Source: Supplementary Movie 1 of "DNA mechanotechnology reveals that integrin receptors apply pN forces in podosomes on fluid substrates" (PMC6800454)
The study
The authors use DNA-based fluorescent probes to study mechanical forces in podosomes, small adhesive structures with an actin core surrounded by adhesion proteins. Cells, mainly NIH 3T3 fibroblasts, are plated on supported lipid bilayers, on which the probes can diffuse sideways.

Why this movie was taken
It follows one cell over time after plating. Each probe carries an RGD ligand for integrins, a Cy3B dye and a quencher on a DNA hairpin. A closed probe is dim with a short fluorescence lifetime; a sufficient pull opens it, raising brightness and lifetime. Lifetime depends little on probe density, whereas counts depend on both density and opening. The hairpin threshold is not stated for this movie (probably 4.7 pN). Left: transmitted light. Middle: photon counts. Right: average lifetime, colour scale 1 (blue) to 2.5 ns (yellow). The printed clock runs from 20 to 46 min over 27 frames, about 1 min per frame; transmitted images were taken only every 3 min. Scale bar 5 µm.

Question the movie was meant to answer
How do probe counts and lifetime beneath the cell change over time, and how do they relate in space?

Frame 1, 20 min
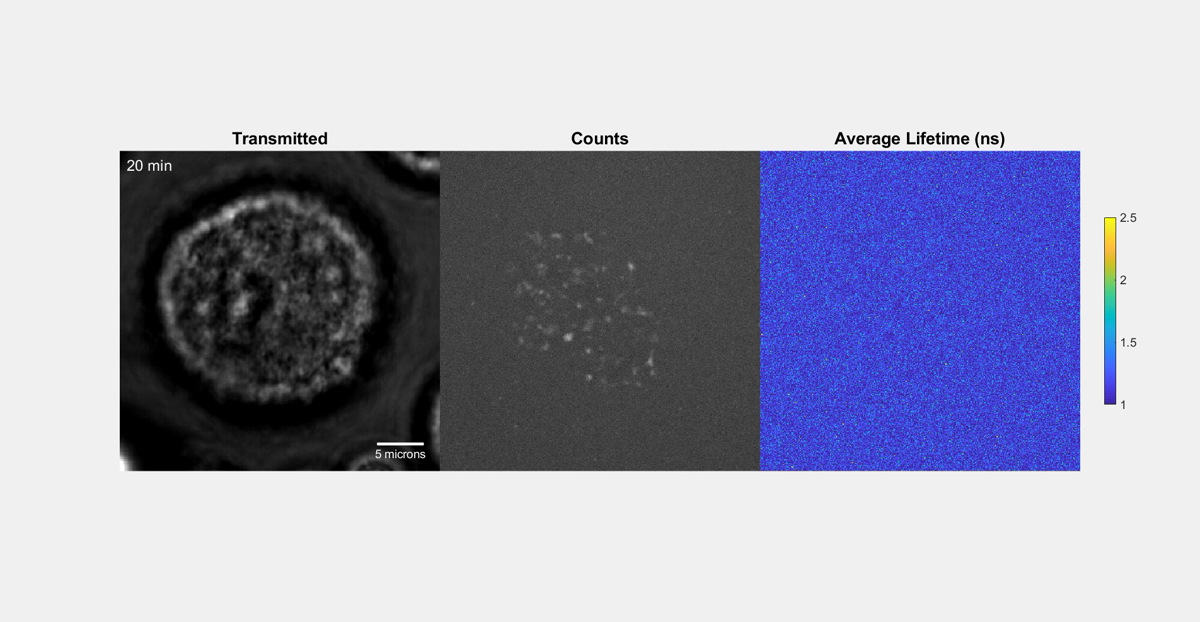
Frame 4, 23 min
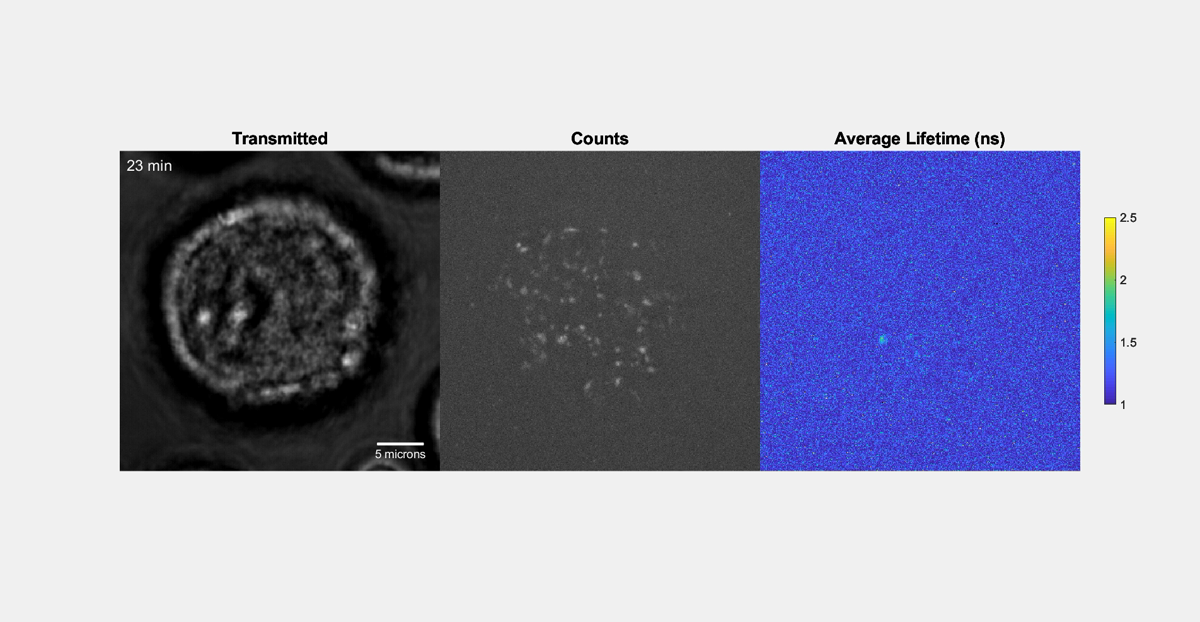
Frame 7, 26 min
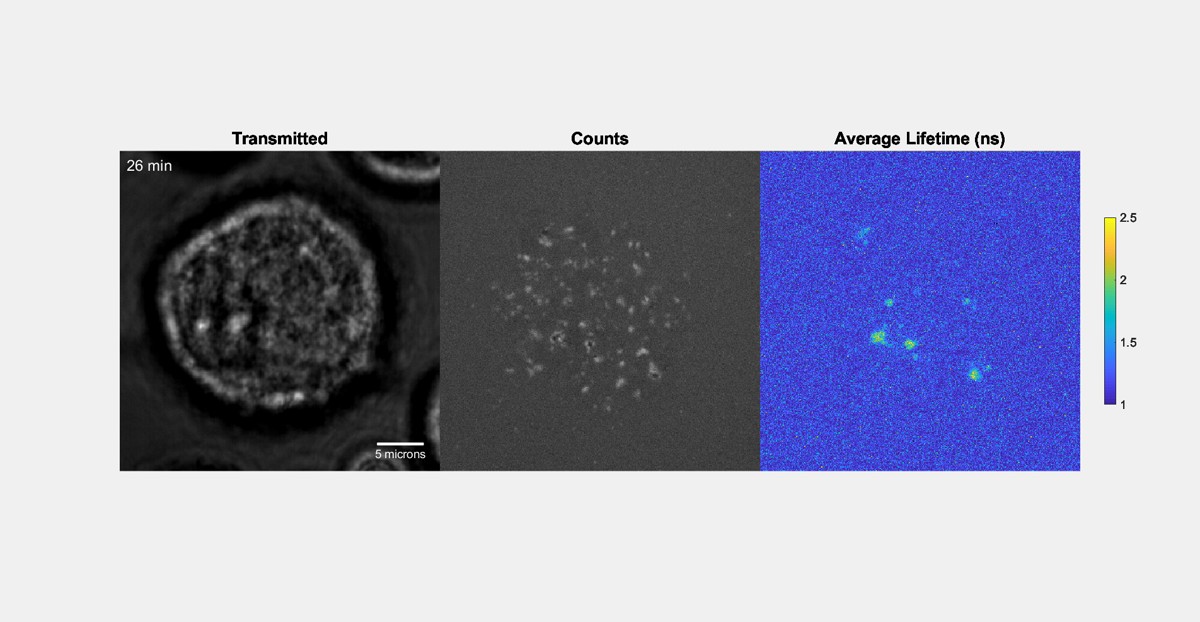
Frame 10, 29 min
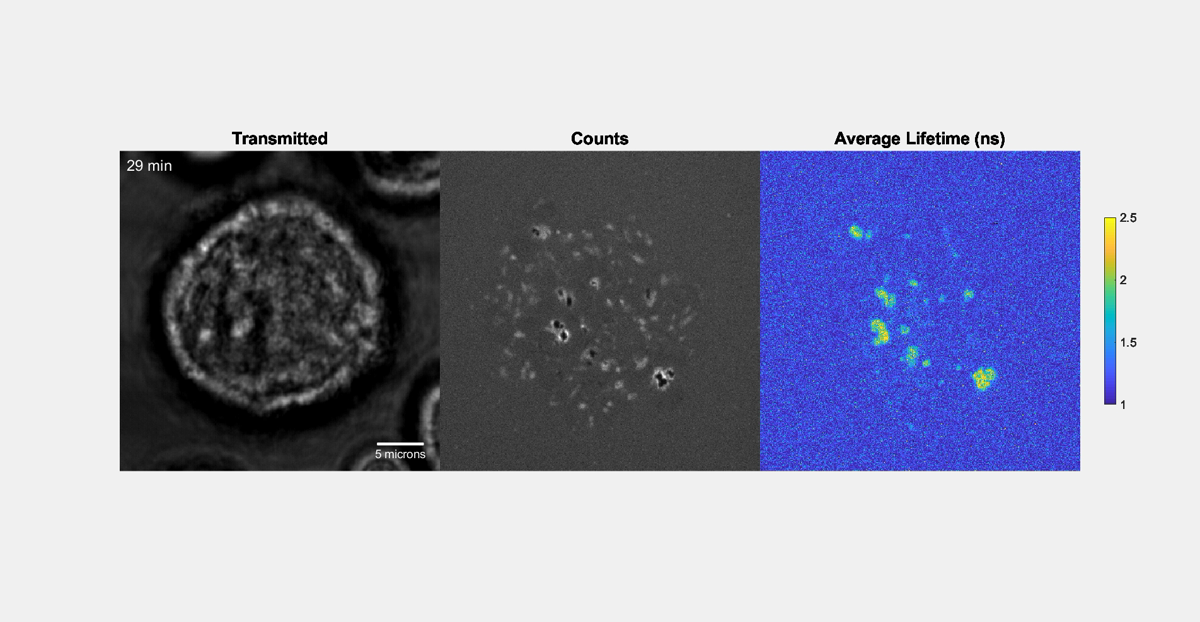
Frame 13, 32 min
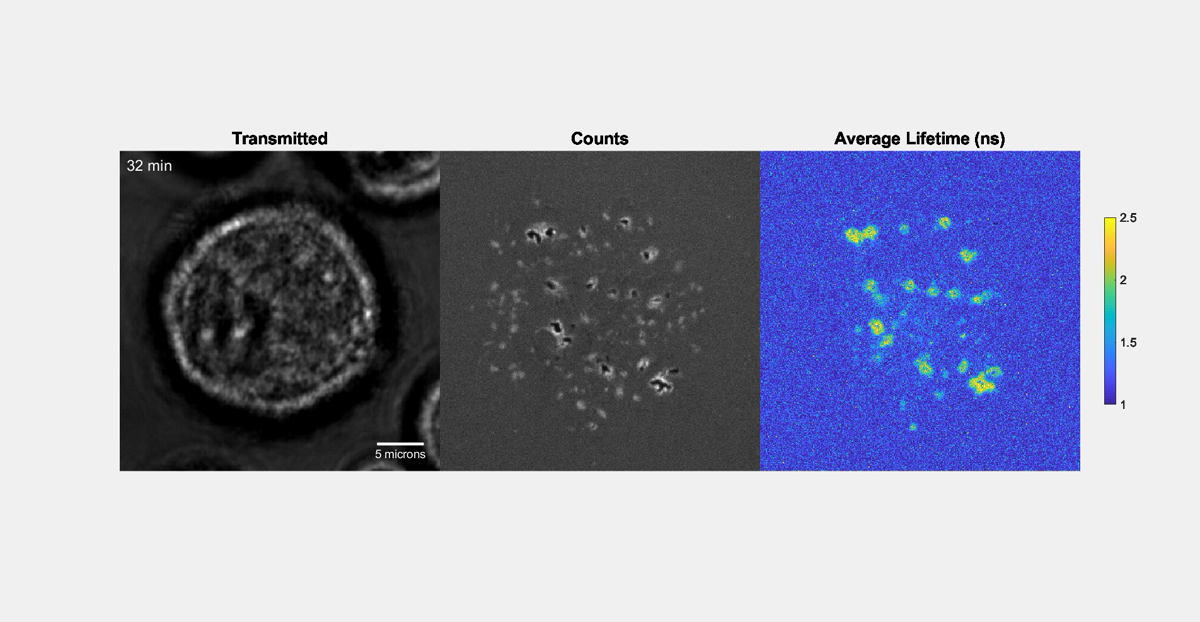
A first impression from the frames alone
Pulling is detected before the adhesion centre loses probe. Frames: at the first site lifetime rises at 23 min, but the dark, bright-rimmed centre appears in counts only by about 25 min. The two upper-edge sites show a similar one-to-two-minute lead at 30-32 min. Established: podosome models have an actin core displace integrin-ligand complexes into a ring that is pulled up by filaments linked to the core. Inference: if a visible core were needed for force, depletion should come first or together with it. The order suggests that a solid integrin cluster already transmits enough vertical pull to open hairpins, and that ring formation follows and may depend on that pull. A core below the resolution limit is the main alternative.

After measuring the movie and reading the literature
Pull shows up before the dark centre
In one fibroblast, at all 18 measured spots where a dark core later formed, pulling on the probes was detected first; the authors already report this order, and a core too small to see, starting with the pull, would look the same.

When a podosome forms on a fluid membrane, some probes beneath it are pulled open, and the centre loses probe as the actin core pushes down. The first reader saw the pull first and suggested that a solid integrin cluster can pull without a core. The test that would decide this, labelled actin at higher speed, cannot be run here: there is no actin channel, and the other two movies have no force readout.

What is seen: the order of detection is real in this one cell. At the first site lifetime jumps at 23 min and a dark centre is clear at 25 min. Of 31 pulling sites found automatically, 18 later turned dark, and in 18 of 18 the pull was detected first, by 2-7 min with a strict darkness test (half-maximum lag, median 1.9 min). Thirteen did not turn dark while tracked. By eye the named sites lag by only about 0-2 min, and the upper-right is nearly simultaneous. Frame averaging and low-photon bias do not explain it.

What is not shown: cause. Darkness is the less sensitive readout, because a small core must outgrow the blur and opened probes brighten the centre. Simulated podosomes with simultaneous onset give apparent lags of 1-6 min, and core delays from one minute before to two after the pull overlap the measured lag. A coarse trajectory fit prefers a delay of 0-1 min. Probe density corrected for opening falls to about 0.87 of its onset value within two minutes, whereas a 2-3 min delay predicts almost none. But this is weak: 11 of 18 sites fall in the first minute, not significantly, and 12 of 18 by the second; peak density does not drop at onset. I infer that pull and core most likely start within about a minute of each other (60%). A longer coreless pull remains possible, and whether the ring depends on it is untested.

The paper already reports the order: depletion was "either preceded by tension (as shown) or occurred simultaneously", with a warning about the 60 s acquisition. Fig. 2g and Supplementary Fig. 14d mark tension at 29 and depletion at 30 min in this cell. A related study with labelled actin sees polymerisation begin inside a solid integrin cluster (PMC7070051), compatible with a hidden early core.

Verdict: observation confirmed and already published with its main caveat; the causal reading cannot be decided here.

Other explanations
1. True tension first, by more than about a minute, from a coreless cluster: about 25%. For: order in 18 of 18 sites; 13 of 31 births not dark while tracked; peak density unchanged at onset. Against: simultaneous onset reproduces the lag; a 2-3 min delay predicts flat density to minute 2, the mean falls (12 of 18 sites).

2. Core first, hidden below resolution: about 13%. For: a core starting 1 min before tension still gives apparent lags of 1-4 min at most growth rates and a density fall like the measured one (0.94, 0.85, 0.75). Against: worse trajectory fit; no dark centre without tension (0 of 763 detections).

3. Artefact of frame averaging, low photons or display: <2%. Against: independent frame noise; centre counts at onset (106) are above surroundings (about 80), so this is not the low-count core bias of Supplementary Note 2.

4. Ring formation depends on the pull: untested here. Paper's photocleavage and TGT work concerns retraction and maturation.

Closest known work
PMC6800454 (source, opened): same cell, same order, same caveat. New here is only the count over 18 sites and the simulation showing that the lag does not fix the order.

PMC7070051 (opened at keyword passages): REF52 cells on RGD membranes; F-actin starts within a solid RGD-integrin cluster, which becomes a doughnut. Actin labelled, but no tension readout.

PMC9953007 (review, opened at keyword passages): proposes core actin treadmilling pulls filaments anchored to the ring; no timing measurement.

PMC1779809 and PMC6858452: search openings only, not opened.

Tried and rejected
Absolute darkness below membrane background as the depletion test: bright rims blur into the core, so LoG contrast was used. Frame averaging as the cause: rejected by noise correlation. Depletion without tension: none found. TGT movies as replicates: not possible. My earlier statement that corrected density falls steadily from the onset minute was too strong: the first-minute change is not significant (11 of 18). Using lag or half-maximum lag to decide the order: fails, as several core delays overlap the data. Automatic tracks around merging clusters are imperfect, and the 4 min median depends on a strict darkness threshold; by eye lags at the named sites are about 0-2 min.

